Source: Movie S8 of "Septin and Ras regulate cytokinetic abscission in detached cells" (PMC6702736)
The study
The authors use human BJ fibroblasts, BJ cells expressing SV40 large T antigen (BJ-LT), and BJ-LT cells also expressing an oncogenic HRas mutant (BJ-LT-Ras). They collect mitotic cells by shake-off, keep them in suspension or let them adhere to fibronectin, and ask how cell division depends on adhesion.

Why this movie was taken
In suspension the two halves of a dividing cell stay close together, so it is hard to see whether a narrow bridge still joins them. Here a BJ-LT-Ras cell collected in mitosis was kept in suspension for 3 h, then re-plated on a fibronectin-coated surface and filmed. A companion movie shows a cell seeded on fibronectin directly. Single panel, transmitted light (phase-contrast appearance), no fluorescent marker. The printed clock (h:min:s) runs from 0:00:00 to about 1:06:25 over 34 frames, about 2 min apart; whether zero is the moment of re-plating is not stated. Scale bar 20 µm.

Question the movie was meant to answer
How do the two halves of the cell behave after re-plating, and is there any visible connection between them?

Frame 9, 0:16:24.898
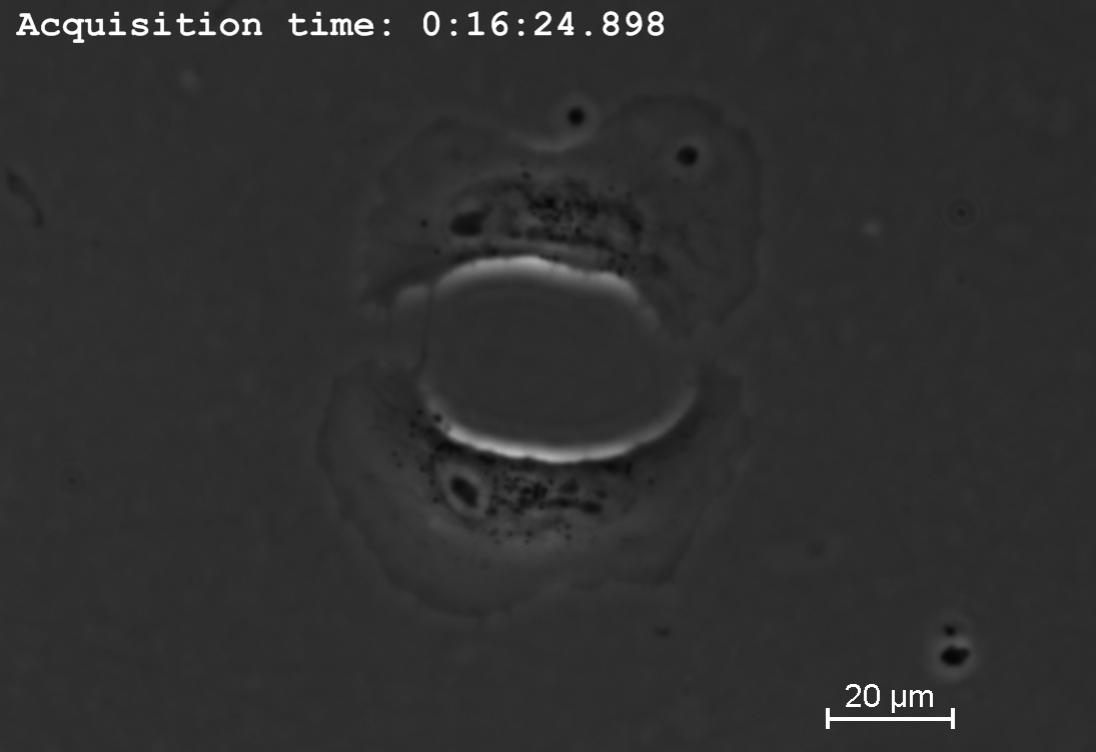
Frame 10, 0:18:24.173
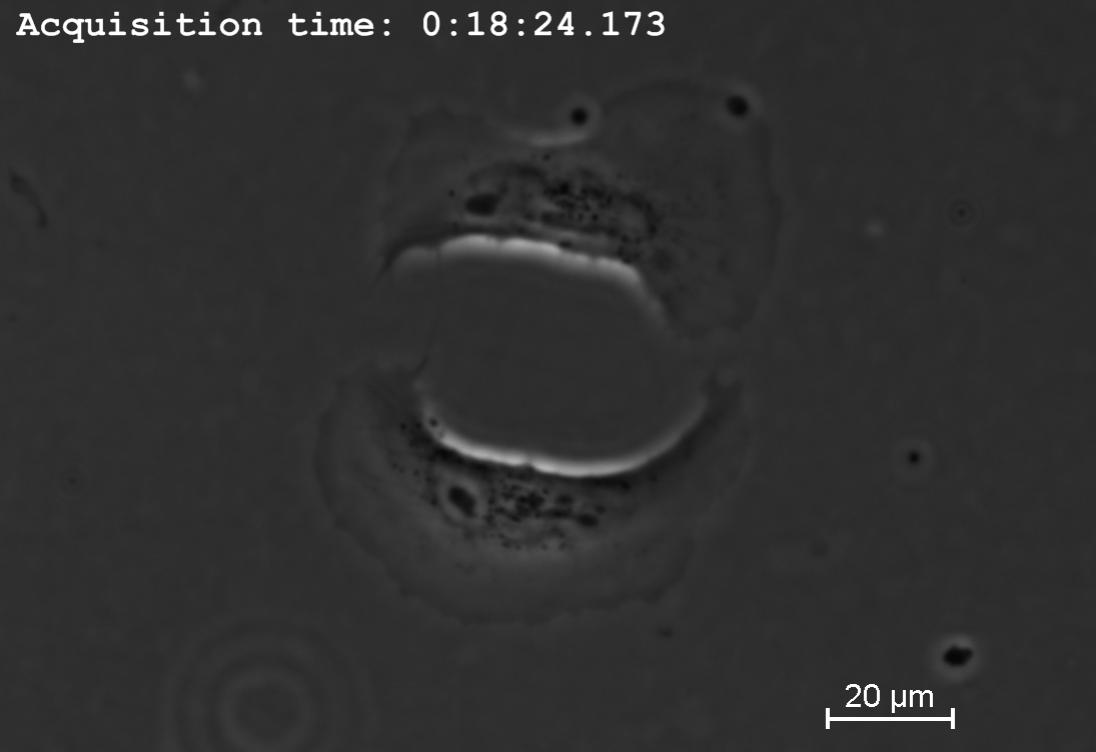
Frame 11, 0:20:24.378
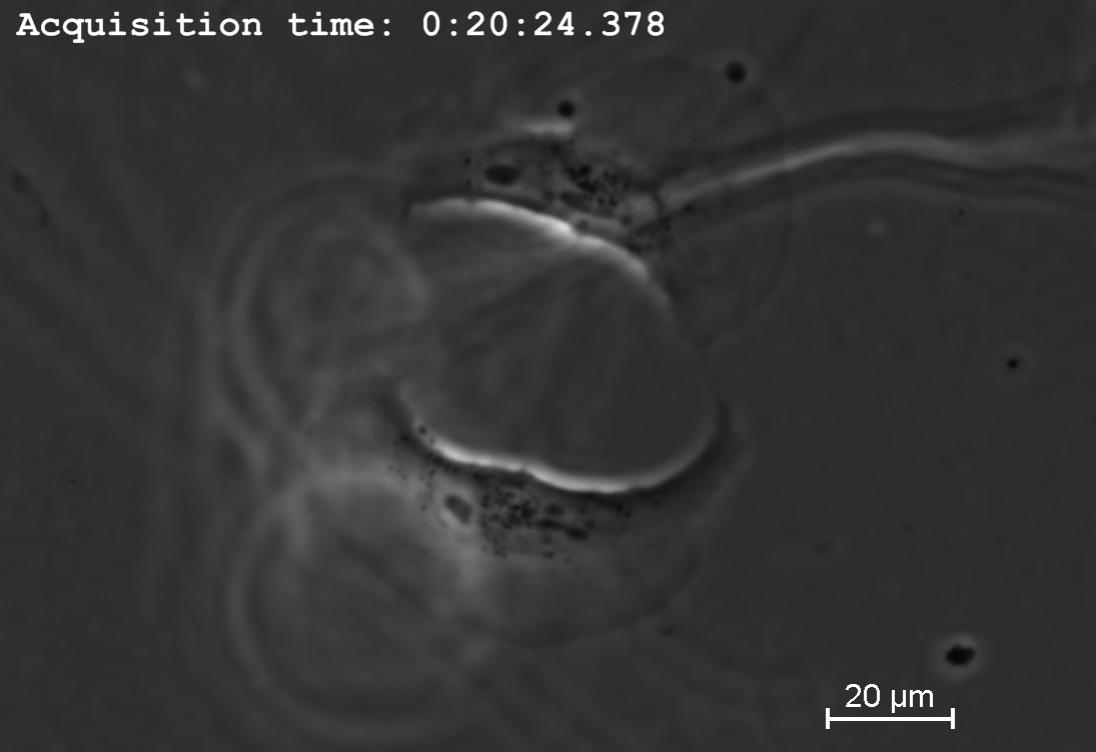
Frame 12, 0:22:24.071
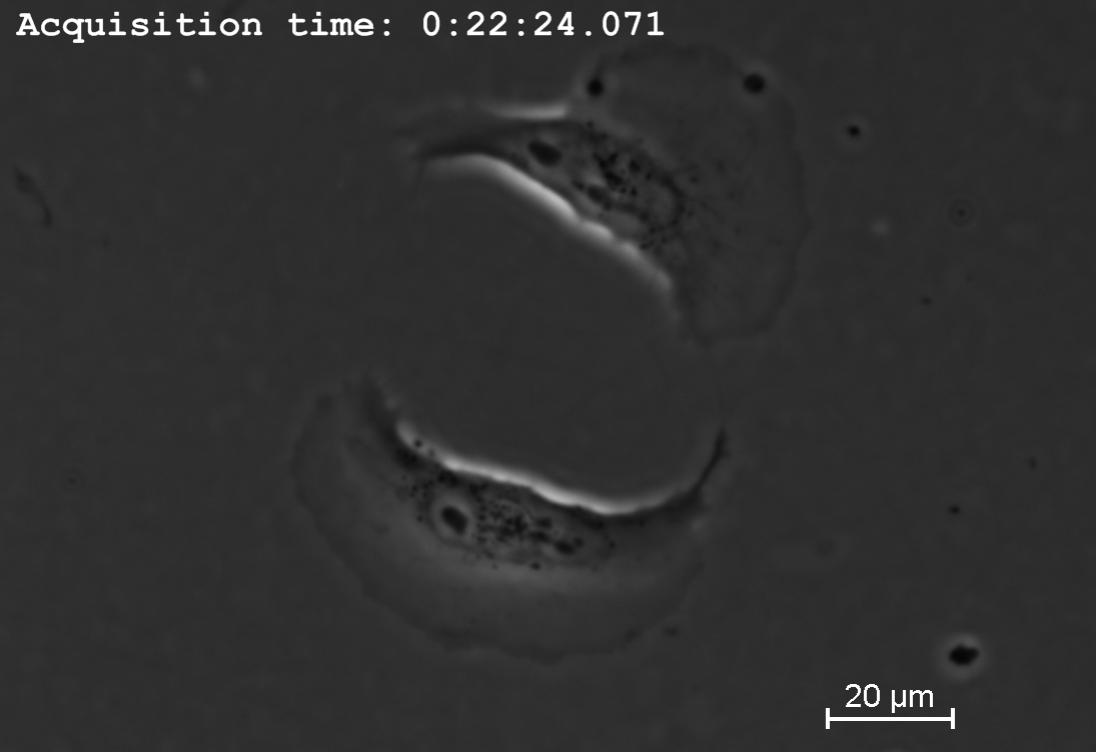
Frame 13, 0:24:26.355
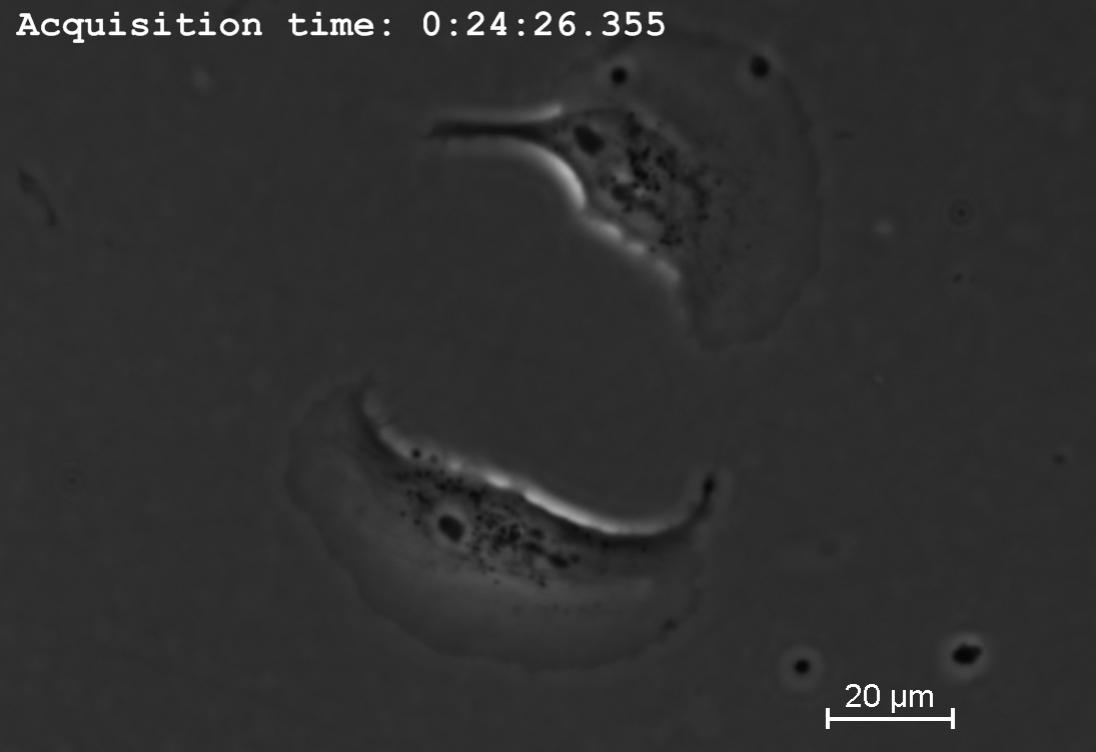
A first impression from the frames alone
Each sister loses one corner, at opposite flanks: a reciprocal tug-of-war could set matched turning without molecular chirality. Frames: at the flank released first, the upper cell's corner collapses into a tail while the lower cell's corner stays lamellar. At the last-contact flank the outcome reverses: the lower corner collapses and the upper one stays spread. Each flank thus has one loser and each cell loses once, which places the tails diagonally and makes both cells turn the same way. Inference: the cell that slips at one flank shifts its weight and grip to the other, making it likelier to win there. Handedness would then be random between pairs but matched within a pair, unlike intrinsic chirality.

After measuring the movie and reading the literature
Separating sisters lose opposite corners and turn alike
In one of four separating pairs looked at, each sister cell shrank to a tail at the opposite end of their shared border and both then turned clockwise by about 200 degrees, but the sisters were already shifting sideways in opposite directions before the border opened, so the order in which the corners gave way need not be the cause.

The decisive tests cannot be run here: the proposal needs many bridge-free pairs and an imposed first release, and this paper's opened movies hold one such pair. The tests that could be run mostly went against it.

Two sister fibroblasts, re-plated after suspension, open a lens-shaped gap and stay joined at two flanks. The first reader saw each cell lose one corner, at opposite flanks, and proposed that losing at one flank helps a cell win at the other.

The end state is real in this pair. By frame 13 the upper-left and lower-right corners are tails, with 120 and 112 µm2 of lamella near the tip against 177 and 192 at the other two (middle threshold; the loosest threshold disagrees). Both rear edges swing clockwise by about 200 degrees in 52 minutes.

The causal order is not supported. The gaps and spikes at the two flanks come within one or two frames of each other. By area the lower-right corner shrinks first, but this depends on threshold. The lower-left 'winner' is itself pulled into a dark wedge before recovering.

More telling, the sisters were already sliding in opposite senses. After correcting for 22-23 px of drift, by frame 8 the upper cell had spread 8.8 µm right and 2.9 µm left, the lower 7.4 µm left and 3.5 µm right, and their granules had sheared by about 4 µm. The lower-left edge jumps suspiciously at frame 5, but the granules show the shear independently. An opposed bias would place the tails diagonally and turn both cells alike without any contest. That it is the cause, and whether the border couples the cells or they matched by chance, is untested.

Diagonal corner loss appears in 0 of 3 other pairs, all bridged. In S9 the sisters first turn oppositely. In S2 both corners at the last contact taper, yet both cells turn clockwise, by about 42 and 58 degrees, although one is tethered to a neighbour. The S1 pair separates along a central bridge. So matched turning can occur without diagonal tails, and a clockwise bias is not excluded.

The source paper says only that the cells migrate apart without a bridge; Fig. 4a happens to show the tails, and Figs 3 and 5 do not address them. The nearest opened paper describes shared handedness tied to border shape in joined, confined pairs. Tension-driven release and steady turning of crescents are also known. What is left is one pair in which counter-sliding precedes release: an anecdote worth counting in more pairs, not a mechanism.

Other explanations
1. Sequential tug-of-war as proposed (first slip decides the second). For: diagonal end state; the left gap is seen about one frame earlier. Against: bias and shear precede both gaps; lag of at most about one frame; order reverses by area at the middle threshold. The needed test, imposing or cutting the first release, cannot be run here. About 0.07.
2. Intrinsic clockwise chirality. For: both cells turn clockwise in S8 and in S2 (about +42° and +58°, frames 13-28). Against: in S9 the sisters first turn oppositely (upper +26°, frames 5-11; lower -21°, frames 5-17). Only 3 pairs measured; not excluded. About 0.13.
3. Independent corner losses and turning that match by chance. For: one pair only. Against: nothing decisive. About 0.15.
4. Common external cue or image motion. Against: the cells face opposite ways; fixed marks translate by at most about 34 px over frames 1-13, while the rear edges rotate about 200°. Below 0.03.
5. Pure artefact. Against: tails plain by eye in frames 12-16. Below 0.02.

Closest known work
Nearest, PMC10259515 (opened, passages): it reviews in vitro cell pairs (Huang 2005, Brangwynne 2000, not opened) whose S-shaped or mirror-shaped junction goes with the direction of rotation, and reports no handedness bias in zebrafish sibling pairs. Same: pair-shared handedness tied to pair geometry. Differs: confined pairs that stay joined. Left as new: one pair of bridge-free sisters that part, with opposed bias, diagonal tails and matched turning afterwards.
PMC5988567 (opened, passages): contact inhibition, with adhesion lost near the contact and tension separating the cells. Same: release under tension. Differs: no two-flank corner loss or turning in the passages read.
PMC5705165 (opened, passages): concave-rear cells turn steadily. Differs: single cells.
PMC10942803, PMC6527183 (search abstracts only): intrinsic cell chirality on micropatterns.
A classic 3T3 sister mirror-image paper recalled from memory was searched for and not found.

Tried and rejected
My first reading of the edge positions ignored stage drift and suggested that only the upper cell was biased; two fixed marks showed 22-23 px of drift and an opposite bias in the lower cell, so that reading is withdrawn. Gradient segmentation could not split the touching sisters. Corner areas vary with threshold, so only the end state is relied on, not the order. Dark-area scoring did not separate winners from losers. Template tracking of the left mark failed in frames 1-5. Frame 11 was left out of measurements because of debris. Movie S10 was too coarse.

